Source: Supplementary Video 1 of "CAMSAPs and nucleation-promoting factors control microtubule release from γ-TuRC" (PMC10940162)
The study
The authors rebuild microtubule formation in vitro from purified components, without cells. They test how other proteins affect human γ-tubulin-containing complexes (γ-TuCs, complete or partial γ-tubulin ring complexes) and the microtubules attached to them.

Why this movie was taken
It is part of the tests of single added proteins. γ-TuCs purified from HEK293T cells carry GCP3-GFP (yellow) and are fixed to the coverslip by an anti-GFP nanobody. Porcine tubulin (17.5 µM, a small part HiLyte647-labelled) is cyan. The added protein is magenta. Top panel: 30 nM mCherry-CDK5RAP2, a γ-TuRC-binding protein, pre-incubated with the γ-TuCs. Bottom panel: 200 nM chTOG-mCherry, a microtubule polymerase, not pre-incubated. Buffer has 50 mM KCl; imaging was at 30 °C. White arrows and numbered "MT" labels (microtubules) were added by the authors. TIRF microscopy, one frame every 5 s, 121 frames; the printed clock runs from 00:00 to 10:00 min. Scale bars 2 µm.

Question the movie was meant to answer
How do microtubules at individual surface-bound γ-TuCs behave over 10 min when CDK5RAP2 or chTOG is present?

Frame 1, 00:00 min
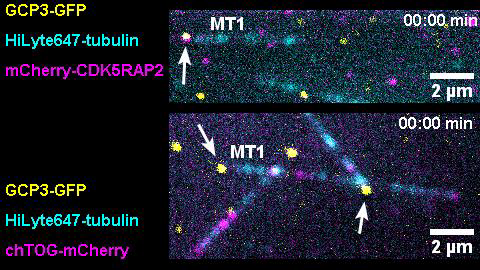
Γ-Tubulin complexes are templates for microtubule assembly. A full ring presents γ-tubulins to αβ-tubulin, caps the minus end and leaves the plus end free to exchange GTP-tubulin, so growth and catastrophe are expected there while the minus end stays put. With the GCP3-GFP complexes held by nanobody, the assay asks whether CDK5RAP2, which binds the complex, or chTOG, which from other work binds tubulin through TOG domains and speeds plus-end growth, alters nucleation, growth or the hold on the minus end.

Nucleation has already occurred as the clock starts. With CDK5RAP2, the arrowed γ-TuC carries mCherry signal, so it has probably bound the activator, and MT1 extends about 5 µm from it. Neighbouring γ-TuCs lack clear mCherry, so occupancy looks incomplete. With chTOG, MT1 and a second microtubule each lead back to an arrowed γ-TuC, while other complexes are bare, as expected if nucleation is inefficient. chTOG sits in patches along lattices and at some far tips, probably plus ends. Sparse labelled tubulin makes the lattices speckled, so the small gap between MT1 and its γ-TuC need not mean detachment. One frame cannot show whether these ends are growing or whether the minus ends are stably capped.

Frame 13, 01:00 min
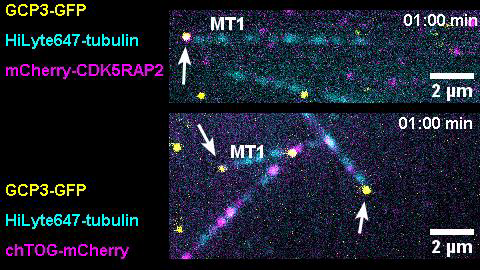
Both arrowed γ-TuCs labelled MT1 keep their microtubule end in place while the free end changes length, which fits a capped minus end and a dynamic plus end. With CDK5RAP2, MT1 lengthens steadily from about 5.5 to 8.4 µm, roughly 3 µm/min, and mCherry stays on its γ-TuC, not at the growing tip, so the activator probably acts at the base. With chTOG, the far tip of MT1 leaves the field within 10 s, an apparent rate above 6 µm/min. That agrees with chTOG's polymerase activity, though one tip in separate experiments is weak evidence.

Between 00:50 and 00:55, chTOG MT1 loses everything beyond the second arrowed γ-TuC, at least 4.5 µm, while the rest stays in line. Catastrophe is likely, though at over 50 µm/min distal breakage or lifting could contribute. By 01:00 the shortened MT1 has swung about its γ-TuC and crosses a neighbouring complex, its old path empty. The chTOG patch at the former crossing stays with the other microtubule, so MT1 probably slipped free of contacts there when it shortened. The swing suggests a flexible but maintained minus-end hold. The second arrowed microtubule stays anchored.

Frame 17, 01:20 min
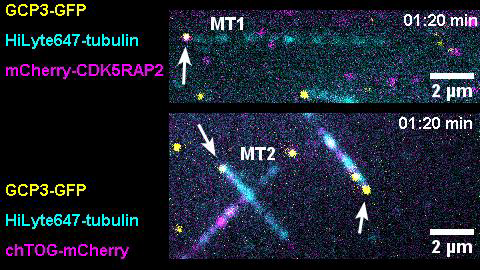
In the chTOG assay, the arrowed γ-TuC loses MT1 and soon holds another microtubule. The remaining 4–5 µm of MT1 vanishes between 01:00 and 01:05. After the distal loss just before, this completes a stepwise shortening toward the complex, so catastrophe fits; at over 50 µm/min, though, lifting or detachment is not excluded. The GCP3-GFP spot stays for two frames without a lattice but with chTOG on it, perhaps carried back by the shrinking end or bound to the γ-TuC itself. MT2, numbered by the authors as a second microtubule, then appears about 2 µm long and exceeds 4 µm 5 s later, too fast for tubulin addition alone. In other work, γTuRC-nucleated microtubules sometimes grew out of the TIRF layer and settled while anchored, whereas captured ones showed two dynamic ends (PMC7280788). MT2's fixed base favours renucleation, but capture is possible.

A GCP3-GFP complex also joins the other arrowed microtubule near its base, where tubulin signal later rises, perhaps a second filament.

CDK5RAP2 MT1 grows about 1 µm, still anchored. Nearby, a lattice lying on both sides of a γ-TuC grows at one end to about 4 µm from it by 01:15, then loses that whole side by 01:20 while the other side remains, as catastrophe at the growing end would do.

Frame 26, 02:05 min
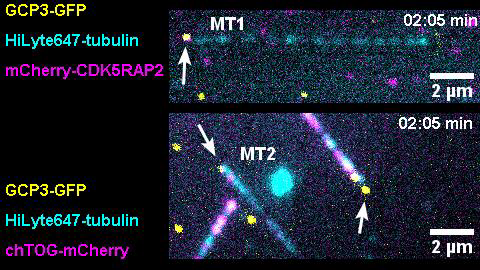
The surviving anchored microtubules keep their minus ends on their γ-TuCs while a crossing microtubule in the chTOG assay is remodelled. MT2 stays on its complex and grows to the field edge within about 10 s, so later plus-end growth cannot be judged. Its 45 s of fixed attachment contrasts with the abrupt loss of MT1.

The crossing microtubule loses its faint segment beyond MT2 between 01:40 and 01:50. A γ-TuC in line with that segment goes by 01:40, GCP3-GFP marks the new, tilted end at 01:50, and a complex lies just off it by 02:05. Probably this γ-TuC capped the microtubule, then lost its surface hold; breakage plus capture of another complex is possible. My earlier reading of it as bare was probably wrong. chTOG increases on the second arrowed lattice. The sudden tubulin mass is probably a drifting aggregate.

CDK5RAP2 MT1 grows about 1.8 µm, near 2.4 µm/min; its neighbour's filament is gone by 01:30.

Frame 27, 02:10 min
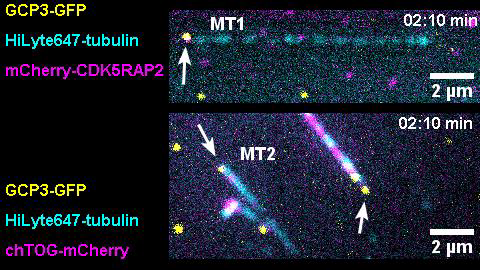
The crossing microtubule in the chTOG assay is being remodelled again, while MT2 and the other arrowed microtubule keep their ends on their γ-TuCs. About 2.4 µm of the crossing lattice, chTOG patches included, vanishes within 5 s, leaving a short chTOG-rich stub. A faint tubulin segment now leads from that stub toward the nearby GCP3-GFP complex, which has shifted about 0.7 µm along MT2. Catastrophe could shorten the free end this fast, but the lost part ran beyond the field, so bending or swinging out of the TIRF layer fits at least as well.

The complex's movement supports the view that it lost its surface hold, perhaps still capping this filament, although a small gap leaves their connection unproven. The remaining stub may be held to the glass, or may be a separate fragment.

The tubulin mass is gone, as expected for a drifting aggregate. CDK5RAP2 MT1 stays anchored, with no resolvable growth over 5 s.

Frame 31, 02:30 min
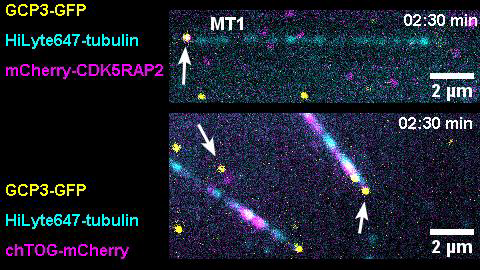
MT2 in the chTOG assay undergoes catastrophe, and its γ-TuC survives. The lattice shortens toward the complex from about 5 µm at 02:15 to about 1.7 µm at 02:20 and is gone by 02:25, leaving GCP3-GFP in place with chTOG on it, as after MT1's loss. By 02:30 the complex has lost that chTOG. Because a segment remains at the base, plus-end depolymerization fits better than release. The apparent loss, about 40 µm/min, is fast, so lifting of the distal part out of the TIRF layer may contribute. The template could nucleate again. The second arrowed microtubule stays anchored.

The crossing microtubule straightens and slides lengthwise, its mobile GCP3-GFP complex at one end and its lattice reaching the field edge at the other. Complex and chTOG patch travel together, about 2.5 µm apart. This strengthens the case that the γ-TuC still caps this filament but has lost its surface hold, and favours swinging over catastrophe for the earlier segment loss.

CDK5RAP2 MT1 shows little lengthening since 02:10, where about 0.8 µm was expected; faint tubulin beyond its bright end means sparse labelling explains this as well as a slowing plus end.

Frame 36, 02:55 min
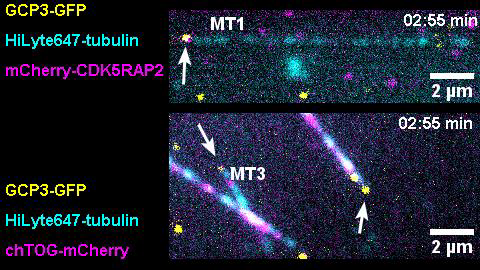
In the chTOG assay the γ-TuC that lost MT2 holds a microtubule again, so this complex probably served as a template more than once. At 02:30 chTOG already sat about 0.5 µm from it; by 02:35 MT3 spans about 2 µm to the crossing microtubule. That is too fast for plus-end growth alone, so MT3 probably grew partly above the TIRF layer and settled onto its neighbour; return of a lifted MT2 remnant is not excluded. Beyond the contact the lattices overlap, hiding MT3's tip. MT3's base stays put while the GCP3-GFP there fluctuates from frame to frame, so its dimness at 02:55 does not mean that the template is lost.

The crossing microtubule's mobile γ-TuC creeps about 0.4 µm further outward, still in line with its lattice.

In the CDK5RAP2 assay, a tubulin segment emerges about 1.8 µm beyond MT1's last clear end at 02:10. The dim stretch between them makes one continuous lattice likely, so MT1 kept growing near 2.4 µm/min with its base anchored.

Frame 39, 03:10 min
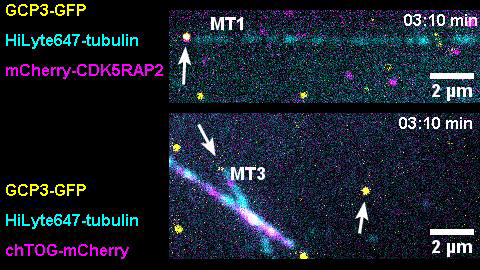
In the chTOG assay, the second arrowed γ-TuC loses its microtubule but survives as a bare complex. Until 03:00 a bright lattice ran from it out of the field, with another GCP3-GFP complex near the base. By 03:05 that complex and the lattice's chTOG are gone, apart from one chTOG patch just beside the filament, leaving about 1.8 µm of tubulin on the arrowed γ-TuC; by 03:10 this vanishes too. Probably a bundled second filament detached with its γ-TuC, while the anchored one underwent catastrophe, its remnant shrinking at 20 µm/min or more. Lifting out of the TIRF layer could contribute. The chTOG evidently did not prevent this loss.

MT3 remains anchored, its base steady although the GCP3-GFP there still flickers. Tubulin in line with it beyond the crossing microtubule suggests it crosses over, though that could be another filament.

CDK5RAP2 MT1 stays anchored with mCherry at its base, and its lattice now reaches the field edge, hiding further plus-end growth.

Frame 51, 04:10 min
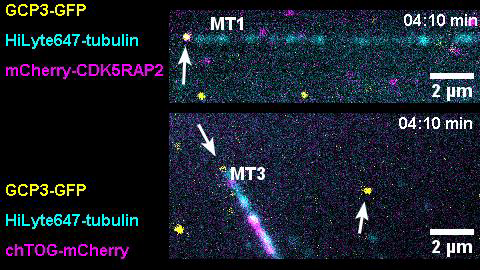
In the chTOG assay, the crossing microtubule is lost in steps while MT3 stays anchored to its γ-TuC, now for over 90 s. Between 03:40 and 03:45 the lattice dims and loses most chTOG along one side of the contact, probably because one filament of a bundle goes. The mobile GCP3-GFP complex simultaneously shifts about 0.4 µm inward, leaving faint lattice beyond it, and disappears by 04:00 while that lattice remains. It may have come off a minus end that outgrew it, as in a companion movie where chTOG is present and a minus end elongates past its γ-TuC; or it capped the partner filament. At 04:05 the opposite end, which had run past the field edge, lies about 2 µm inside the field with a chTOG patch on it, and by 04:10 the path is empty. An end receding with chTOG fits plus-end depolymerization.

MT3 now runs straight through the former contact to the field edge, confirming that it crossed over. Its distal stretch becomes chTOG-rich by 04:05–04:10, by recruitment, transfer or alignment of another filament.

The second arrowed γ-TuC stays bare for the full minute, so a surviving template does not renucleate promptly. CDK5RAP2 MT1 stays anchored, its plus end out of view.

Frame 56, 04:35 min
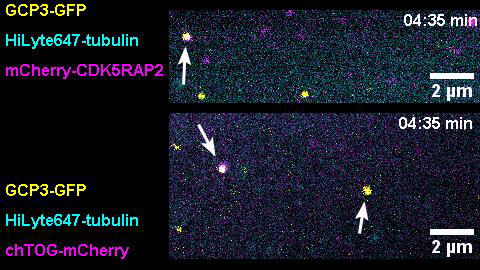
Both labelled microtubules undergo catastrophe within seconds of each other, and both γ-TuCs outlast them. CDK5RAP2 MT1, anchored since the movie began, shortens toward its base. It still spans the field at 04:10, has lost its outer 2 µm or more by 04:15, and measures about 3.4 µm at 04:20 and 0.7 µm at 04:25; it is gone at 04:30. The later loss, roughly 30 µm/min, suits plus-end depolymerization after GTP-cap loss; the 8 µm lost between 04:15 and 04:20, near 100 µm/min, may include distal breakage or lifting. Its GCP3-GFP and mCherry persist, so CDK5RAP2 probably stays on the template without protecting the distant plus end.

In the chTOG assay, MT3 loses distal chTOG by 04:25, ends about 4 µm from its base at 04:30 with chTOG concentrated partway along, and by 04:35 leaves one compact spot where chTOG overlaps GCP3-GFP, as after the losses of MT1 and MT2. The repetition suggests chTOG carried back by the shrinking end, perhaps on a very short stub; fresh recruitment to the exposed γ-TuC is another possibility. Release with the whole lattice lifting away is less favoured, but not excluded. The second arrowed γ-TuC remains bare.

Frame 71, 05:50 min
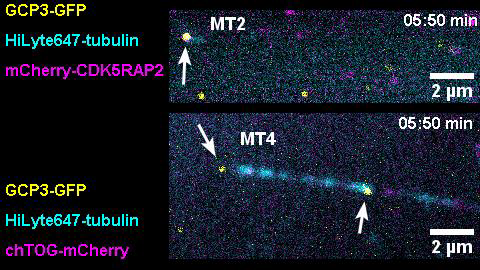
Both γ-TuCs that had lost their microtubules support assembly again. The CDK5RAP2-bearing complex holds a short MT2 about 20 s after MT1 disappeared, and MT2 grows to about 1.8 µm by 05:10, 2.4 µm by 05:25 and 3.3 µm by 05:40 while its base stays fixed. This is good evidence that one template nucleates repeatedly, with mCherry still on it as MT2 starts. By 05:50 less than 1 µm remains, so MT2 has probably undergone catastrophe from its plus end, losing about 30 µm/min.

In the chTOG assay, the compact signal fades from the γ-TuC, faint tubulin and chTOG appear beside it at 05:00, and MT4 reaches 3.2 µm by 05:05 and over 5 µm by 05:10. That is too fast for tubulin addition alone, so MT4 probably grew partly above the TIRF layer or was captured; the persistent gap of about 0.6 µm leaves its capping unproven. Its chTOG-bearing tip meets the second γ-TuC at about 05:15 and runs on without a break, reaching about 4 µm beyond it by 05:30. This continuity favours one filament passing over that complex, not new nucleation there. The rate after contact, near 15 µm/min, still probably includes lattice settling onto the glass.

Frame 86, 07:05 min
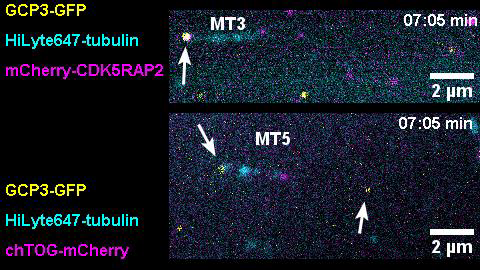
Both γ-TuCs now hold another numbered microtubule, strengthening the case for repeated use of one template. With CDK5RAP2, MT2 finishes disappearing by 06:00 and its complex, still carrying mCherry, stays bare at 06:15. MT3 then extends from the fixed base to about 1.6 µm at 06:30 and 3.2 µm at 06:50, too progressive for capture of a finished filament. It gains little by 07:05, so its plus end has probably slowed or paused.

In the chTOG assay, a chTOG-rich filament meets the distal MT4 path at 06:15 and aligns with it by 06:30, suggesting bundling. MT4 is then lost toward its base: by 06:50 everything beyond the second γ-TuC is gone and a chTOG patch lies about 1 µm nearer the first; at 06:55 little more than 1 µm of faint tubulin and chTOG remains beside the first γ-TuC; at 07:00 only a weak chTOG spot does. These anchored intermediates favour catastrophe, though nearly 70 µm/min suggests that lifting or release contributed. MT5, about 3 µm long with chTOG at its far end, appears at 07:05 and reaches its complex without MT4's gap. Renucleation is likely; a returning MT4 remnant is possible but less so.

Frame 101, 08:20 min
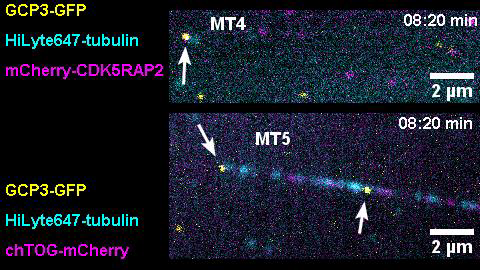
In the chTOG assay, MT5 keeps its base on its γ-TuC while its free end grows past the second γ-TuC to the field edge. Its tip reaches that complex by about 07:20 and lies about 0.7 µm beyond at 07:30 and 4.4 µm beyond at 08:10, averaging near 6 µm/min. This continuous advance, often with chTOG concentrated at the tip, suggests polymerase-assisted plus-end growth over the second complex rather than nucleation from it. The first 3.4 µm, gained in 15 s, is faster and probably includes lattice settling onto the glass, as MT4's still faster advance along this path did.

CDK5RAP2 MT3 extends to about 5.3 µm by 07:40, so the pause I inferred was brief, or dim lattice hid growth. At 07:45 about 3.2 µm remains on the complex and by 07:50 none, so MT3 shortens toward its anchored base at 25–40 µm/min, as expected for plus-end catastrophe rather than release. The complex survives bare, with mCherry still present, and by 08:20 holds a tubulin stub of about 0.5 µm, labelled MT4: probably another nucleation by the same template.

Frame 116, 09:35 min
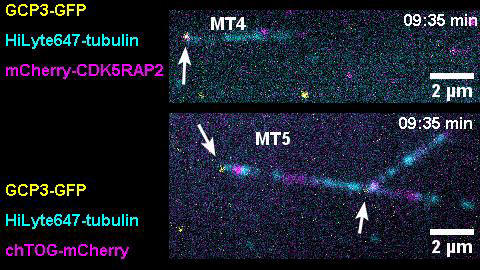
In the chTOG assay, the second arrowed γ-TuC has probably become active again after roughly six minutes without a microtubule clearly its own. chTOG overlaps its GCP3-GFP at 09:00, preceding the filament. A faint, chTOG-tipped filament leaves that site obliquely to MT5 at 09:20, about 1.8 µm long, and reaches 4 µm by 09:35. This apparent rate near 9 µm/min suggests polymerase-assisted growth, though settling onto the glass may contribute. The bright chTOG patch at the junction lies about 0.4 µm from the dim GCP3-GFP, so splaying from an MT5 bundle or capture remains possible.

MT5 stays anchored. A chTOG patch appears progressively nearer its base, from about 2 µm at 08:45 to 0.7 µm at 09:35, perhaps by lattice diffusion or on the end of an overlapping antiparallel filament.

CDK5RAP2 MT4 elongates from its fixed complex, from about 2.1 µm at 08:45 to 4.8 µm, near 3.2 µm/min. This matches MT1's early rate, with mCherry at the base, and strengthens the case that the same template nucleated again.

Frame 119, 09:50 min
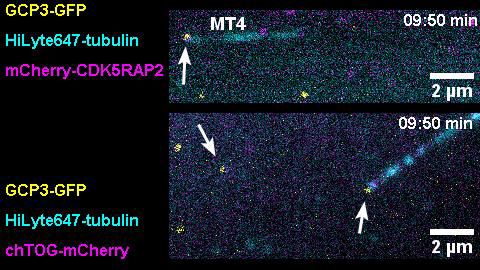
In the chTOG assay, MT5 is lost while its γ-TuC survives, and the second complex keeps its own microtubule. MT5 ran past the field edge at 09:35; only about 2.8 µm remains on its base at 09:40, and by 09:45 the γ-TuC is without a lattice, with faint chTOG on it. The last step, at least 30 µm/min, fits plus-end depolymerization. The first removes over 8 µm in 5 s, very fast for catastrophe alone, so lifting or release of a bundled partner probably contributed. The near-base chTOG patch goes while tubulin there persists, so it either dissociated or left with such a partner.

The oblique filament outlasts MT5 and still leads to GCP3-GFP, making splaying from an MT5 bundle less likely and renucleation by the second γ-TuC more likely, though capture is not excluded. It already reaches the field edge, so further growth cannot be followed, and chTOG stays near its base.

CDK5RAP2 MT4 stays anchored at about 5 µm with no resolvable growth over these 15 s, from a brief pause or a dim, sparsely labelled tip.

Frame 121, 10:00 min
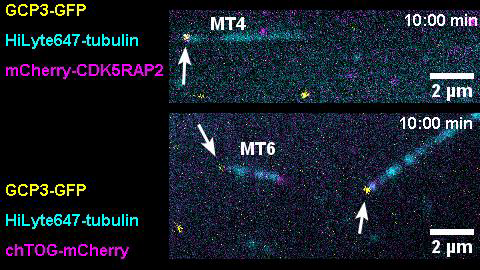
In the chTOG assay, the γ-TuC that lost MT5 probably templates another microtubule at once. It is bare at 09:50; by 09:55 MT6 extends about 1.8 µm from it, and by 10:00 about 2.8 µm, with chTOG at the advancing tip. The first step is too fast for tubulin addition alone, so MT6 probably grew partly above the TIRF layer, or a lifted MT5 remnant resettled along a similar path. The next micrometre, gained in 5 s, also exceeds the earlier 6 µm/min, but the moving chTOG tip supports plus-end growth. GCP3-GFP persists dimly at the base.

The second γ-TuC keeps its microtubule. CDK5RAP2 MT4 stays anchored with mCherry at its base; its growth is barely resolvable.

By the end, one arrowed γ-TuC in each assay has carried successive microtubules, most clearly with CDK5RAP2. Neither protein prevented microtubule loss, and without a control, their effects on nucleation or growth cannot be quantified.

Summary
Surface-held γ-TuCs template microtubules: the minus end stays on the complex while the free plus end grows and is lost. The arrowed CDK5RAP2-bearing complex shows this cycle most clearly. MT1 grew at about 2.4–3 µm/min, reached the field edge by about 03:05 and was lost at 04:15–04:30. MT2 (about 04:50–05:50), MT3 (by 06:30–07:45) and MT4 (from 08:20, about 5.4 µm at the end) followed from the same point, with mCherry at the base. MT1, MT2 and MT3 each left a shortened, anchored remnant before vanishing, which fits catastrophe.

With chTOG, six numbered microtubules occupied one complex in turn. Several appeared micrometres long within 5 s, so settling onto the glass, capture or a returning remnant may explain part of their apparent growth. MT5's tip averaged near 6 µm/min and MT4's near 15 µm/min past the second γ-TuC, often carrying chTOG. MT1 (00:55–01:05), MT2, MT3, MT4 (06:50–07:00) and MT5 were also lost stepwise toward the base, though often too fast for depolymerization alone. The second arrowed γ-TuC lost its microtubule at 03:00–03:10, stayed without a clear one of its own for about six minutes, then probably nucleated at about 09:20.

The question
The movie answers this partly. With either protein present, an individual γ-TuC can outlast its microtubule and carry another. The CDK5RAP2 case is strong: MT1 (00:00–04:10), its shrinkage (04:15–04:30), the bare complex, and progressive regrowth of MT2, MT3 (06:30–07:05) and MT4 (08:20–10:00). The chTOG case supports the same behaviour less securely, because MT4 kept a gap from the complex and MT2, MT3, MT5 and MT6 appeared abruptly. Its best evidence is MT5's growth (07:20–08:10). In other work chTOG accelerated both growth and nucleation from human γTuRC (PMC7280788). Here tips seemed faster with chTOG, but one field each, no control and different pre-incubation prevent attributing nucleation, growth rate or attachment to either protein.

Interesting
1. Successive microtubules reuse directions. CDK5RAP2 MT1–MT4 share one axis, while chTOG MT1, MT4, MT5 and MT6 lie along nearly the same line, but MT2 and MT3 take others. The template's fixed orientation may set direction, or flow and surface contacts may guide it. The pattern is clear, its cause uncertain. Comparing angles across many γ-TuCs while rotating flow would test this.

2. chTOG sits on the arrowed γ-TuC just after microtubule losses (01:05, 02:25, 04:35, faintly 09:45) and on the second one before its filament appears (09:00). It might be carried back by the shrinking end, bind the exposed γ-TuC, or mark a dim stub. Confidence is moderate for the pattern, low for its cause. Faster, brighter tubulin imaging and chTOG mutants unable to bind tubulin or γ-TuCs could separate these.

3. A GCP3-GFP complex moved with the crossing microtubule's end (02:05–02:55), then shifted inward and vanished while faint lattice remained beyond it (03:45–04:05). Minus-end capping may outlast surface attachment and then itself fail. Confidence is moderate for the first, low for the second; a bundled partner or chance association remains possible. Polarity marking and deliberate release of nanobody-held complexes would test it.

